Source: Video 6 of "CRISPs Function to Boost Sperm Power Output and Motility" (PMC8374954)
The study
The authors film mouse sperm at high speed and trace the tail's centreline to test what the CRISP proteins (cysteine-rich secretory proteins) do in tail movement. They compare sperm from mice lacking CRISP1, CRISP2, CRISP4, or both CRISP1 and CRISP4 with sperm from wild-type mice.

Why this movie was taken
It is the representative example for Crisp2 knockout mice. CRISP2 is normally built into the sperm during their formation in the testis. One sperm from the cauda epididymis is tethered by its head to a glass slide, with its tail free, in modified TYH medium at 25°C. Single panel, dark-field microscopy, 20x objective: no fluorescent marker, the sperm appears bright on a dark background. Mouse sperm are about 110 µm long: mid-piece 24 µm, principal piece 80 µm, end piece about 6 µm. The stated recording rate is 400 frames per second; about half the frames in the file are repeats, so the real time per frame is uncertain. No clock or scale bar is visible in the frames shown.

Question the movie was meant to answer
How does the tail of a sperm without CRISP2 move, in each region along its length and from one beat to the next?

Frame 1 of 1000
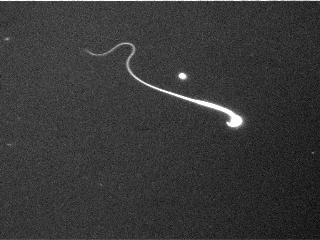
A mouse sperm stands tethered by its hook-shaped head, so the work its tail would normally spend on swimming now goes into bending. The tail's core is the axoneme, where dynein motors slide neighbouring microtubule doublets. Because the doublets are anchored at the base, sliding becomes bending, and switching activity between opposite sides sends alternating bends toward the tip. The mid-piece, wrapped in mitochondria, scatters strongly here as the thick segment behind the head. The principal piece thins as its outer dense fibres and fibrous sheath taper, so it should become more flexible distally.

CRISP2, absent here, is known from other work to occur in the acrosome and tail accessory structures and to regulate calcium channels. The movie asks whether each region still bends, and whether beats repeat faithfully.

At this instant the sperm is curved near the neck, with its hook facing back along the tail, but the rest of the mid-piece and proximal principal piece are nearly straight. The distal tail carries several tight bends of alternating direction. That fits waves travelling tipward while the stiffer proximal tail bends little, but one frame cannot separate a phase of a normal beat from a lasting proximal stiffness, nor prove that the bends are moving.

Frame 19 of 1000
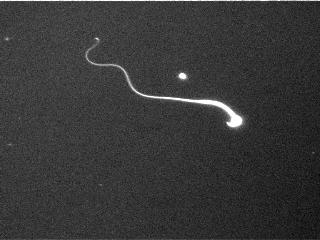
The tail is propagating bends toward its tip, so dynein-driven sliding is switching sides in sequence along the axoneme. The tight distal bends seen earlier move out along the principal piece, and the outermost runs into the tip and shrinks to a small terminal hook. Behind them a new bend starts as a shallow inflection just beyond the mid-piece, then sharpens as it moves distally, probably because the tapering fibres and sheath resist the motors less there.

The mid-piece is not passive. Its curve toward the hook side tightens, swinging the proximal principal piece over to that side while the head stays fixed. This weakens my earlier idea of a lasting stiffness along the whole proximal tail. The mid-piece has not yet reversed its curve, though, and the tail just beyond it stays fairly straight, so a limited or one-sided proximal bend remains possible. Without CRISP2, then, bends still form and travel; whether each beat repeats the last needs a full cycle.

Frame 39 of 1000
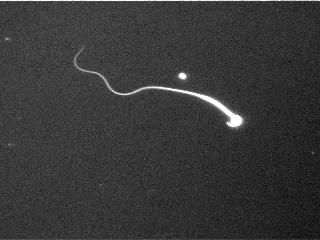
The mid-piece now swings back. Its curve toward the hook side first tightens a little more, then opens, carrying the proximal principal piece to the anti-hook side. This fits a handover from the doublets that drove the hook-side bend to the opposing set, possibly aided by elastic recoil of the outer dense fibres. The curve shallows but does not reverse, so the mid-piece still bends one-sidedly.

Just beyond it, an opposite bend appears as the curve tightens, sharpens, and travels well into the principal piece. The hook-side bend then broadens and follows it out. This weakens my earlier suggestion of limited bending there: that region does bend both ways. Further out, older bends keep moving tipward, and the outermost runs off the end.

The distal tail regains much the same series of bends, while the mid-piece is straighter than before. That could mean beats differ proximally without CRISP2, or simply that the phases do not match exactly; more cycles are needed.

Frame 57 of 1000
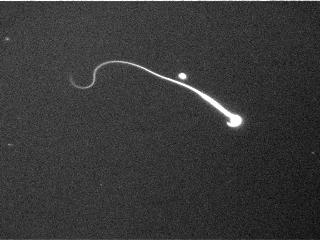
The mid-piece keeps opening its hook-side curve until it is almost straight, but it still does not reverse. The hook-side bend ahead of it travels into the middle of the principal piece and grows into a broad arch. The anti-hook bend beyond it moves into the distal tail and tightens into a U near the tip, while the older bends run off the end. Sliding is therefore still handed along the whole axoneme without CRISP2, and the more distal bend is again the sharper.

Between the arch and a small remaining hook-side curve near the mid-piece's end, the proximal principal piece forms a shallow anti-hook bend. This probably starts the next wave, with the opposing doublets only weakly bending this thick region. The tail now holds fewer, larger bends than before, so its shape varies. That could be another phase of one beat or a real difference between beats; repeated frames make the uneven steps unreliable as timing.

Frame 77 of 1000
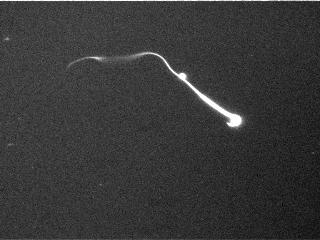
The mid-piece finally reverses: its hook-side curve flattens and gives way to an anti-hook curve of only about 10°, strongest where it meets the principal piece. This weakens my idea of one-sided bending, although the swing remains small, as expected if the outer dense fibres resist sliding there. The anti-hook sweep also stops at a particle that meets the proximal principal piece roughly 10 µm beyond the mid-piece, so contact may limit the swing.

The hook-side curve I called a remnant is really the start of the next bend. It sharpens markedly where the principal piece leaves the particle, either because the hook-side-driving doublets meet less resistance there, or because the particle holds the tail while the free part beyond folds over it. The shallow anti-hook bend ahead of it travels distally, supporting my guess that it began a wave. The broad arch reaches the tip region and flattens, after the older U runs off the end.

The anti-hook segment blurs to more than twice the usual tail width while moving sideways more slowly than its sharp neighbours. It therefore probably leaves the focal plane, so the CRISP2-deficient tail may not beat in a single plane and its projected curvature may be understated.

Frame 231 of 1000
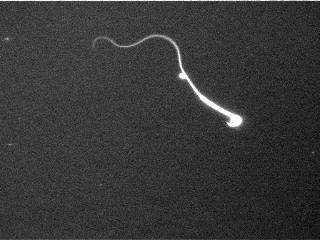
The tail's anti-hook sweep is held up and then released. From about frame 130 the proximal principal piece lies at the fixed particle and hardly advances, while bends keep moving beyond it. Near frame 153 it slips past and whips across within a few frames, its fastest proximal movement so far. The mid-piece then bends nearly 30° to the anti-hook side, so the opposing doublets can slide in this stiff region without CRISP2, perhaps helped by stored elastic strain. A hook-side bend next forms at the neck, spreads through the mid-piece, and sweeps the principal piece back past the particle into a broad anti-hook C.

The next reversal is much smaller. The tail reaches the particle again, and the mid-piece straightens and curves only about 15° to the anti-hook side, so its large reversal is tied to the release rather than typical. The distal tail now carries more, shorter waves than at the previous anti-hook phase, which suggests imperfect repetition.

The particle stays put while the tail crosses to either side, so it is not fixed to the tail. The hold and sudden release suggest that contact really obstructs the beat, although the tail could also slide over or under it. Variation therefore cannot be assigned to CRISP2 loss alone.

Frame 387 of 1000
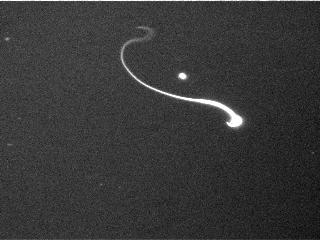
The CRISP2-deficient mid-piece falters and recovers within one cycle. Its hook-side bend forms from the neck and reaches about 40° near frame 265, relaxes by about 10°, then tightens again to nearly 60° before it finally opens. The principal piece does not wait: near frame 280 a hook-side bend appears in it and runs toward the tip, with the tail well clear of the particle. Distal dyneins can therefore probably switch sides without a mid-piece reversal.

The mid-piece then opens slowly until straight, curves only about 15° to the anti-hook side, and bends back to the hook side from the neck. Its reversals are thus shallow beside its hook-side bends.

Further out, the principal piece repeats an earlier sequence: a broad hook-side arch runs off toward the tip while a second hook-side bend sharpens behind it. Part of the irregularity is therefore a recurring pattern, although the tail does not return to exactly the same shape.

The lingering straight phase and this second bend coincide with the tail lying at the fixed particle, so obstruction remains an alternative to CRISP2 loss there, but not for the bend near frame 280. The hook-side bend blurs as it travels, which fits out-of-plane motion, but fast movement could also smear it.

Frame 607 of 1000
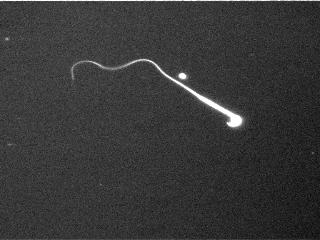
The CRISP2-deficient tail still beats vigorously, with no visible fatigue or lasting stiffening. The mid-piece passes from a shallow anti-hook curve of about 10° or less to a hook-side bend of about 50° that builds from the neck, then opens at much the same pace until it is straight. What stays uneven is the sweep of the proximal tail as a whole: it swings quickly toward the hook side, in about 18 frames, and returns more slowly, ending against the particle.

Broad bends also divide as they travel. In the latest cycle the distal part of the anti-hook bend sharpens and advances while a second anti-hook bend forms behind it, with a nearly straight stretch between. The following hook-side arch likewise leaves two hook-side bends, separated by a shallow reversal. The motors may switch sides in one segment while the next still holds its bend, so the wave does not pass on as one unit.

The anti-hook split occurs with the tail clear of the particle, which weakens obstruction as the whole explanation; the hook-side split still coincides with the tail lying at it. A wild-type littermate sperm from the same study also sends several short bends down its principal piece while its mid-piece holds one curve, so the splitting cannot be pinned on CRISP2 loss.

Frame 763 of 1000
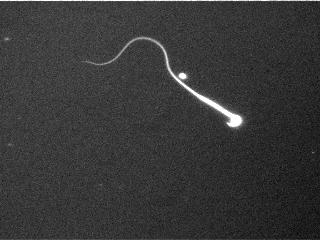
The CRISP2-deficient mid-piece repeats closely while the distal tail does not. The straight mid-piece and paired hook-side bends of the previous frame return almost unchanged shortly before the current one, and the tail then regains nearly its shape of about 78 frames earlier. Between these matching shapes, however, the two cycles differ. In the first, a short hook-side bend forms within the principal piece and divides the anti-hook bend, so three or so short waves reach the tip; in the second, one large anti-hook C travels to the tip. Splitting is therefore not obligatory, and nothing suggests the motors are tiring.

In both cycles the mid-piece builds a hook-side bend of nearly 50° from the neck, opens it somewhat more slowly, and barely passes straight to the anti-hook side. The hook-side arch then divides: a shallow reversal appears in the principal piece while the mid-piece is straightening, probably because opposing dyneins there engage before the mid-piece switches.

The proximal tail lies at the particle during that division and does not cross it, so contact could still limit the swing. The anti-hook bend of the first cycle divides with the tail clear of it. Lost CRISP2-dependent calcium control is another possible cause, but this movie reports no calcium.

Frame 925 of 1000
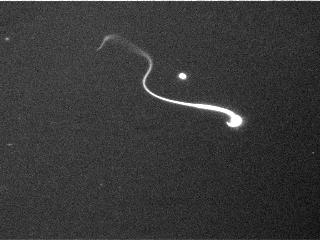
The CRISP2-deficient tail keeps the same strong beat, with no sign that the motors are tiring. The mid-piece twice builds a tight hook-side bend of about 45–50° from the neck and opens it again at a similar pace. The first time it only straightens before bending hook-side again; the second time it passes briefly through an anti-hook curve of about 5°. The distal tail again varies: the first anti-hook bend divides with the tail clear of the particle, whereas the next sharpens as a single C and runs off the tip.

The hook-side arch divides again. A small hook-side bend appears where the principal piece lies against the particle, with a shallow reversal separating it from the older arch. This alignment strengthens contact as a trigger for that bend, although opposing dyneins engaging early could produce the same shape. The two hook-side bends survive in the distal tail at the current moment, whereas at nearly the same mid-piece phase one cycle earlier a single one dominated. Proximal repetition is therefore closer than distal repetition.

The stretch between these bends blurs to about three times the usual tail width while moving sideways more slowly than sharp segments elsewhere. That points to bending out of the focal plane rather than a fast local whip.

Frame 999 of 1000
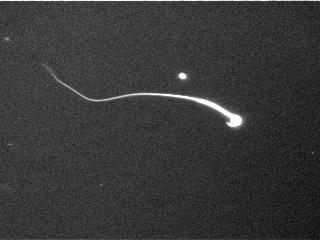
The mid-piece and distal tail now run out of step. The mid-piece goes on tightening its hook-side bend at the neck to nearly 60°, as strong as any in the movie but built over about twice the usual time, then opens it at an ordinary pace into a broad arch that spreads into the proximal principal piece. The motors there have slowed their switching, not weakened. Meanwhile the distal tail keeps reversing: the anti-hook bend widens into a C as the old hook-side bends run off the tip, then divides when a short hook-side bend appears within the principal piece. The next anti-hook bend sharpens and moves to the tip, leaving a shallower one behind.

That hook-side bend has no visible precursor from the mid-piece, so dyneins probably switch locally where the tail is more flexible, although a weak precursor could be missed. The tail stays clear of the particle throughout, so contact is not needed to make bends divide.

This CRISP2-deficient tail therefore ends still bending and propagating in all regions, with a hook-side-biased proximal beat and a more variable distal one. A wild-type littermate sperm likewise holds its mid-piece curved while short bends pass distally, so this mismatch alone does not show a CRISP2 defect.

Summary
Axonemal dyneins slide microtubule doublets. Basal anchoring turns sliding into bending, and switching between opposing doublets sends bends tipward. The fixed head turns this work into tail sweeping. Without CRISP2, bends form and travel through mid-piece and principal piece throughout.

In frames 1–77 tight distal bends run off the tip and the mid-piece first reverses, by only about 10°. Near frame 153 the tail, held at a fixed particle, slips past it, and the mid-piece makes its one large anti-hook bend, nearly 30°. Near frames 265–300 the mid-piece half-opens and tightens again while the principal piece sends out another bend. From then on the mid-piece reaches similar hook-side bends of about 45–60° each cycle and barely reverses. In frames 907–977 it builds one of its strongest bends at about half speed while the distal tail keeps reversing, so the motors slow but do not weaken. The dominant period is about 77 frames, with hook-side peaks 72–110 frames apart. At the stated 400 frames per second that is about 5 Hz, but the file's true frame rate is uncertain.

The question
Partly answered. The CRISP2-deficient mid-piece bends strongly toward the hook side (about 35–60°) and usually only 0–15° the other way. That bend usually builds and opens at similar pace, but the proximal tail as a whole swings faster toward the hook side than back. The principal piece carries alternating bends that sharpen distally, with more of them than the mid-piece makes; the faint end piece is hard to follow. Proximal beats repeat better than distal ones (607–763, 845–925).

This is one tethered sperm, and its anti-hook sweep reaches the particle in nearly every cycle, touching or overlapping it in about a third of frames. Two other wild-type sperm in the study beat regularly, with main bends running continuously from mid-piece to tip. The wild-type littermate control, however, is also irregular: its mid-piece holds one curve while several short bends pass distally. The movie therefore cannot show that CRISP2 loss causes the irregularity. In another study of several tethered sperm, Crisp2 knockouts beat with smaller amplitude and less motor power, without a significant change in cycle time (PMC8159377).

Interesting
First, extra bends arise within the principal piece and divide travelling ones (frames 61–77, 280, 565, 635, 790, 961). Opposing dyneins may switch locally, ahead of the mid-piece. I am confident of the division and that contact is not required, since several occur clear of the particle. Wild-type sperm can do it too. Curvature maps from many particle-free knockout and wild-type sperm would show whether CRISP2 loss makes it commoner.

Second, the particle probably shapes the proximal beat. The tail pauses there, new hook-side bends start there, and the release near frame 153 is followed by the only large mid-piece reversal. Part of the one-sided mid-piece beat may therefore be mechanical. I am moderately sure; repeating the recording away from debris would decide.

Third, parts of the principal piece blur between sharp neighbours (frames 77, 447, 925) while moving slowly, so they probably leave the focal plane and appear too shallow. I am moderately confident; three-dimensional high-speed imaging would settle it.

